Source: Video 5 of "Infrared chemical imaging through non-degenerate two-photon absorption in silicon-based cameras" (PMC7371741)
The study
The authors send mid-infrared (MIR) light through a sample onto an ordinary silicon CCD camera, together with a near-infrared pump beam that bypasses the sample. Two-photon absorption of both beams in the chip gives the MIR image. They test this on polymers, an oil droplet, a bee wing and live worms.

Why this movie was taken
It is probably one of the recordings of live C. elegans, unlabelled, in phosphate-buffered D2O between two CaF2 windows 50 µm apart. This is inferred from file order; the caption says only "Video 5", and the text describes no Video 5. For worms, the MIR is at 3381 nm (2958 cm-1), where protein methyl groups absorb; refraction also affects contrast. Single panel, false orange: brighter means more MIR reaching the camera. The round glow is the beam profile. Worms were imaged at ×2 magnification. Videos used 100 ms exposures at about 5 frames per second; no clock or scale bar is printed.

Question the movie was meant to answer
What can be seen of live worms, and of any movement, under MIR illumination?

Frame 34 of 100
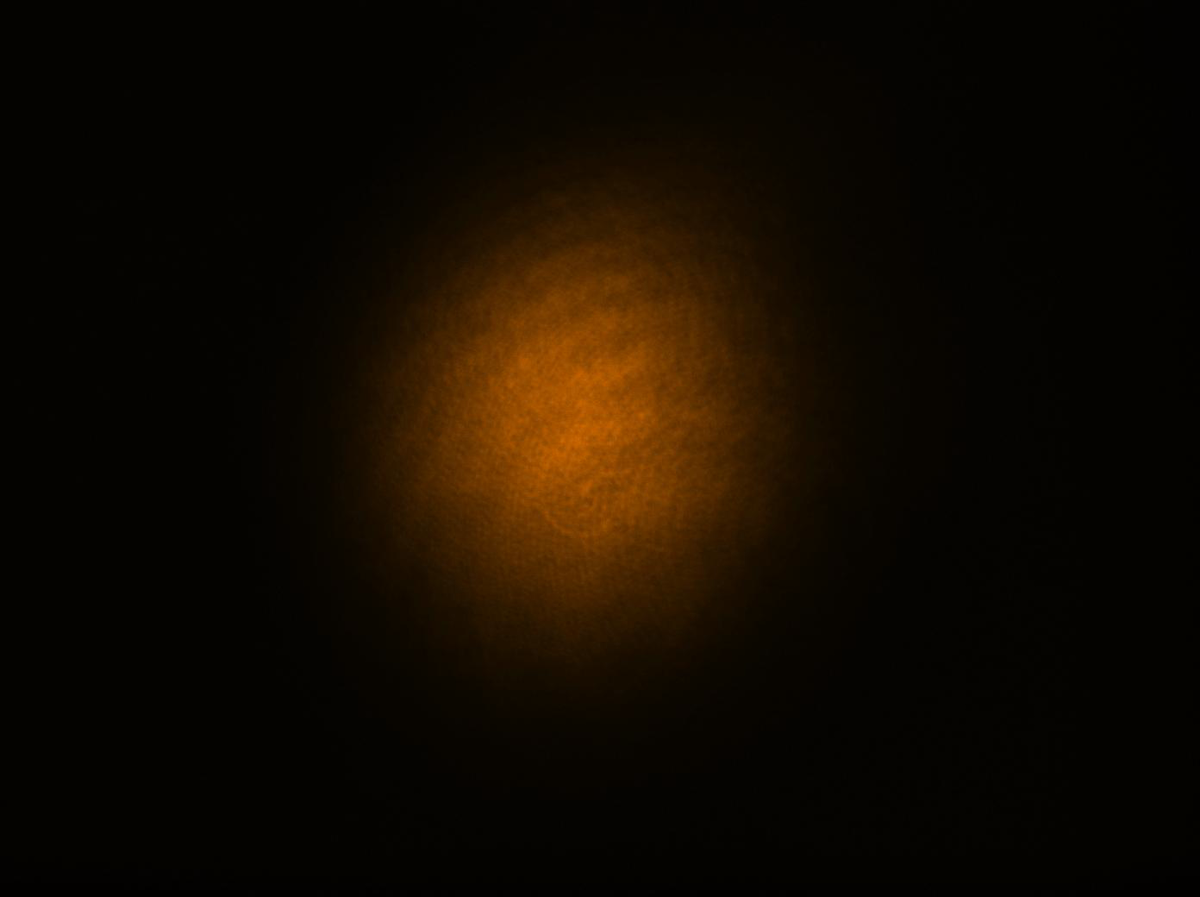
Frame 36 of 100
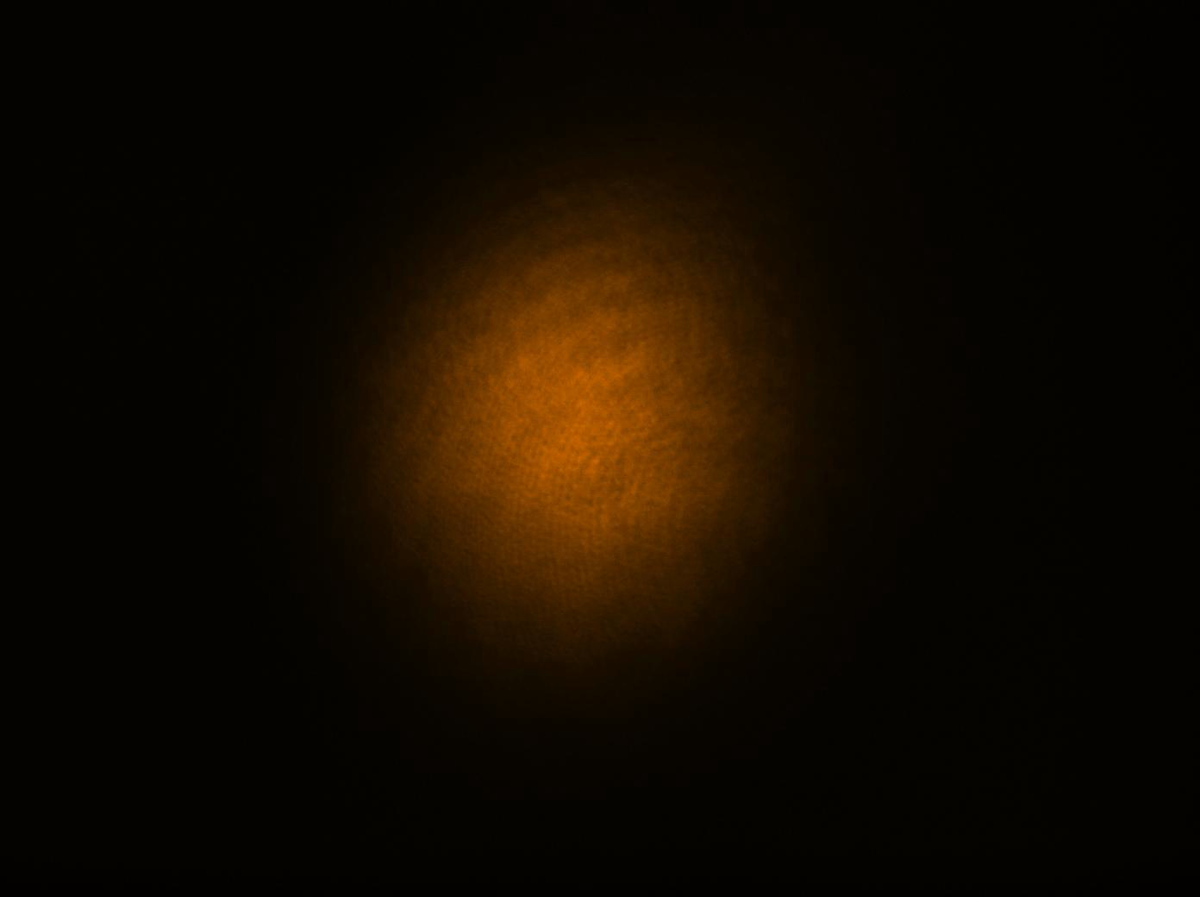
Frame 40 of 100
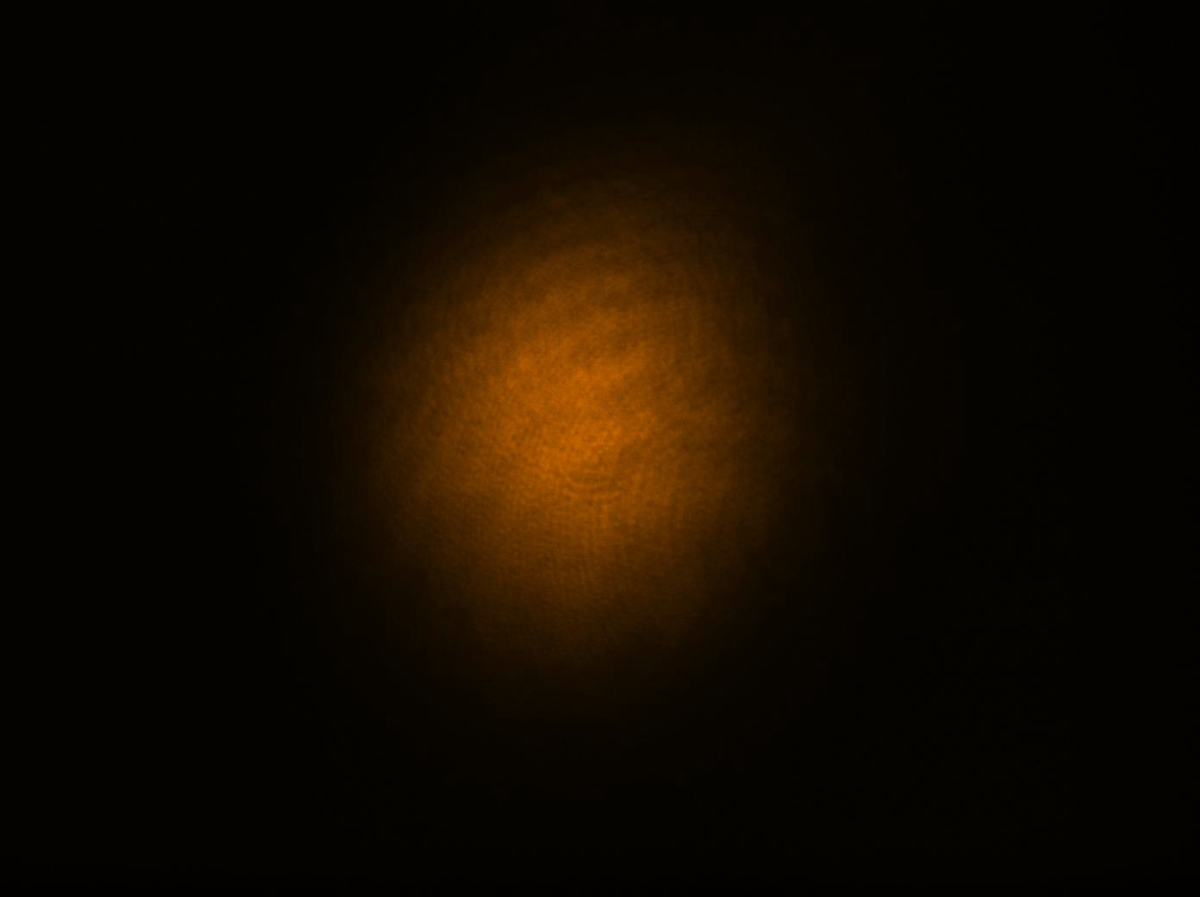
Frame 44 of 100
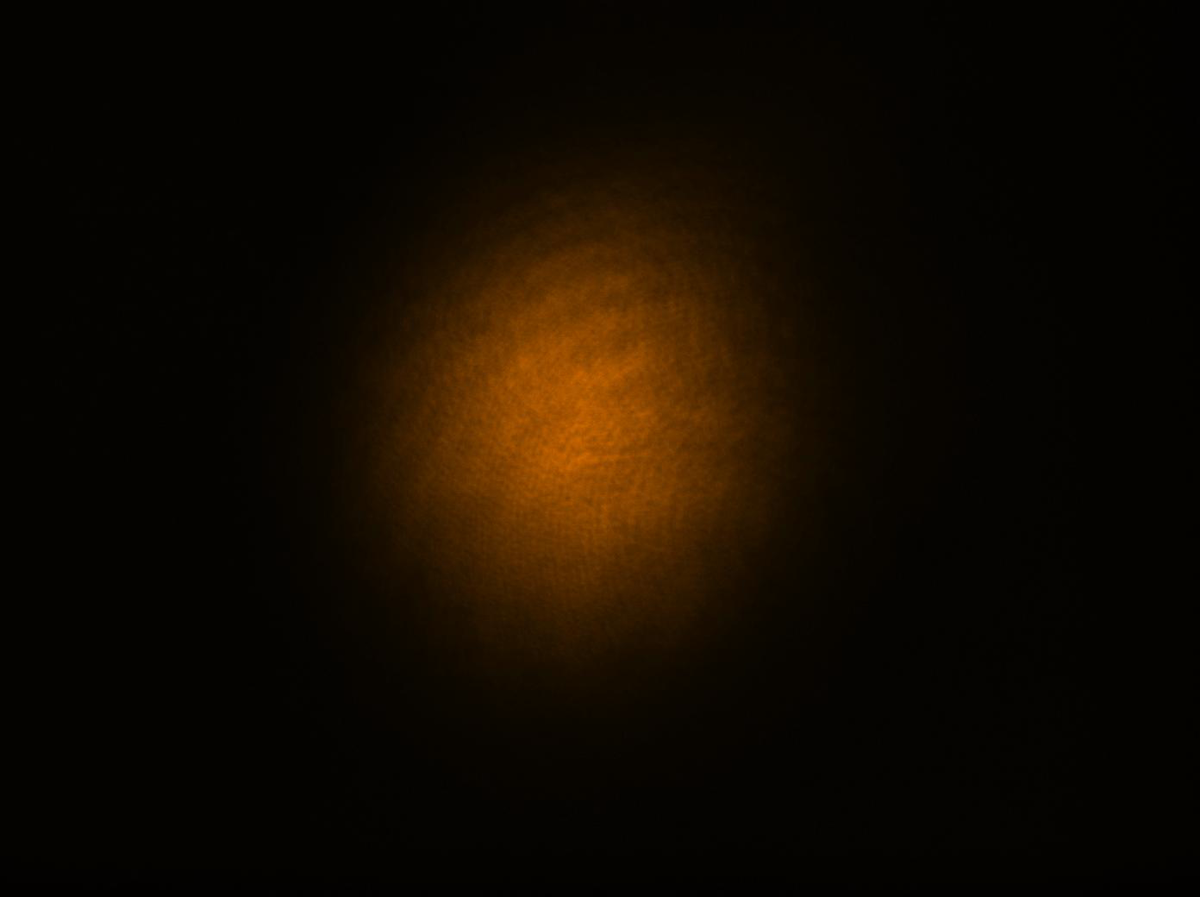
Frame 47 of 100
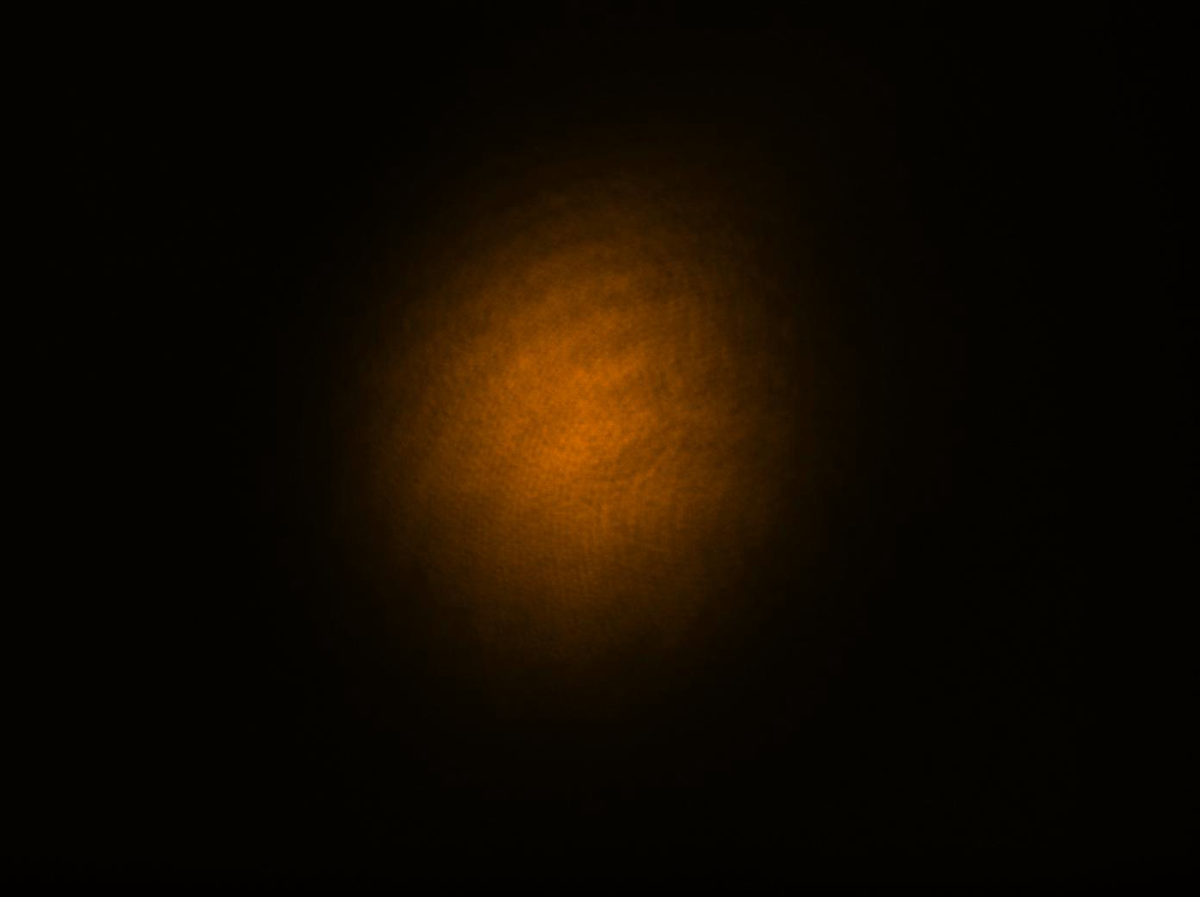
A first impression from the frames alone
Bending wave reverses direction through a near-complete coil. Seen: the raw frames show only edges, namely a bowl-shaped rear loop (34-37), nested arcs of a compact coil (40), then long nearly straight lines turning crosswise to oblique (44-49). The notes, which followed the outline after allowing for the steady glow, put bends travelling trailing-to-leading before the coil and leading-to-trailing after it, with real progress only afterwards. Known: C. elegans drives forward and backward waves with separate motor neuron sets, and a reversal followed by a deep turn and forward movement is a common sequence. Inference: reversal wave, coil, quick end flick, then sustained travel fits that sequence best if the leading end is the head. The opposite polarity (forward first, then a long retreat) is not excluded.

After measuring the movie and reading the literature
Worm coils, then backs out of its coil
One live worm nearly closes on itself, and within a few frames of the tightest point its body bends and its slide along its own axis both change direction, which is what an ordinary switch between forward and backward movement would look like.

What cannot be tested comes first: there is one worm in one recording, its head cannot be identified, and no control separates infrared light or D2O from normal behaviour.

The worm is nearly invisible in this file because it is probably the authors' raw version, without background subtraction. Dividing by worm-free frames reveals the whole body. Video 4 is the same take, flipped and cleaned, so it is a better view and not a second animal. I tracked the midline there through the coil and checked it on the assigned movie: the same-frame midline beat its neighbours in 35 of 35 frames.

Call the end that leads in and out of the field A, and the other B. Before the coil, two bends travel from B toward A at about 0.03 body lengths per frame, and the coil's own bend moves the same way more slowly. Afterwards a bend travels from A toward B at about 0.06. The slide along the body axis agrees: toward B for about half a body length, a stop at frames 37-38, then toward A. The ends are then only 0.16-0.21 body lengths apart. Changing the assumed body length leaves the signs and timing unchanged. Weak points are low whole-body regression values and a coil bend whose position during frames 38-42 was too noisy to show the release directly.

The flip through a near-complete coil is therefore real, but it was measured in one of three deep curls. The first curl passed without it and the third could not be measured. The claim that progress came only afterwards is partly wrong: the earlier slide toward B is hidden because the body is curled.

The proposed meaning, reversal then turn then forward run, is possible but unproven. In a published omega turn the deep bend starts at the head and runs to the tail as forward movement resumes. Here the second coil's bend arises in the B half, which leans toward B as head and a retreat afterwards. Against that, the measurable bend of the third curl moved toward B, and neither width nor texture marks the head. I put it at 55 to 45.

The source paper reports only that live worms can be filmed; Figures 3-6 show none. Switching of wave direction around deep coils is known in C. elegans. Nothing general is new here; the setting is unusual, and a coil withdrawn rather than completed would need repeats with the head identified.

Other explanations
1. First reader's sequence, A = head (reversal, deep turn, forward run): about 45% on polarity. For: sustained A-first travel afterwards, A-tip blur at frame 40, third-curl bend moving toward B. Against: the second coil's bend arises in the B half, the wrong end for a head-led omega turn.
2. Passive unwinding or fluid drift: about 7%. For: the centroid drifts one way throughout. Against: slide changes sign and peaks at 22 px/frame, and a new bend travels A to B after the coil.
3. End swap or fixed-length fitting artefact: under 3%. Against: A visible through the coil; result unchanged at L 255 and 285; 35 of 35 frames match in Video 5.
4. Splice, duplicate or reordered frames: under 2%; frame differences are steady.
5. Response to infrared heating or D2O: untestable, no control and no stimulus onset.

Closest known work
PMC5030097 (opened, passages): nearest. Same: wave direction switches around a deep coil, tracked through self-contact in C. elegans. Differs: agar crawling, 91 escape trials, known head; the order is reversal, head-led omega bend, forward. Left as new here: only the setting (infrared view, D2O, thin chamber) and the possible retreat out of a coil, n = 1. PMC4653917 (opened, passages): reversal, deep turn, forward sequence in acid avoidance. PMC5780044 (abstract only): different oscillators for forward and backward movement. PMC6062986 (abstract only): backing coupled to omega turn. PMC13737917 (abstract only): infrared imaging of immobilised C. elegans in D2O.

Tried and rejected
Free midline fitting on Video 5 failed twice because contrast is only a few per cent; replaced by scoring Video 4 midlines in Video 5. A first fit with too long a body collapsed after frame 40. The first Video 4/5 alignment was dominated by background. The third curl: a partial-body fit of frames 52-73 gave edge-limited, jumping bend positions, so my earlier by-eye claim that it repeats the reversal is withdrawn. Also withdrawn: that B starts three deep curls. Head/tail from width and brightness gave no verdict. Fits of frames 6-11 and 52-58 used manual starts; they show A-first gliding early while a bend already travels from B. Specks left near the worm's path were not pursued.

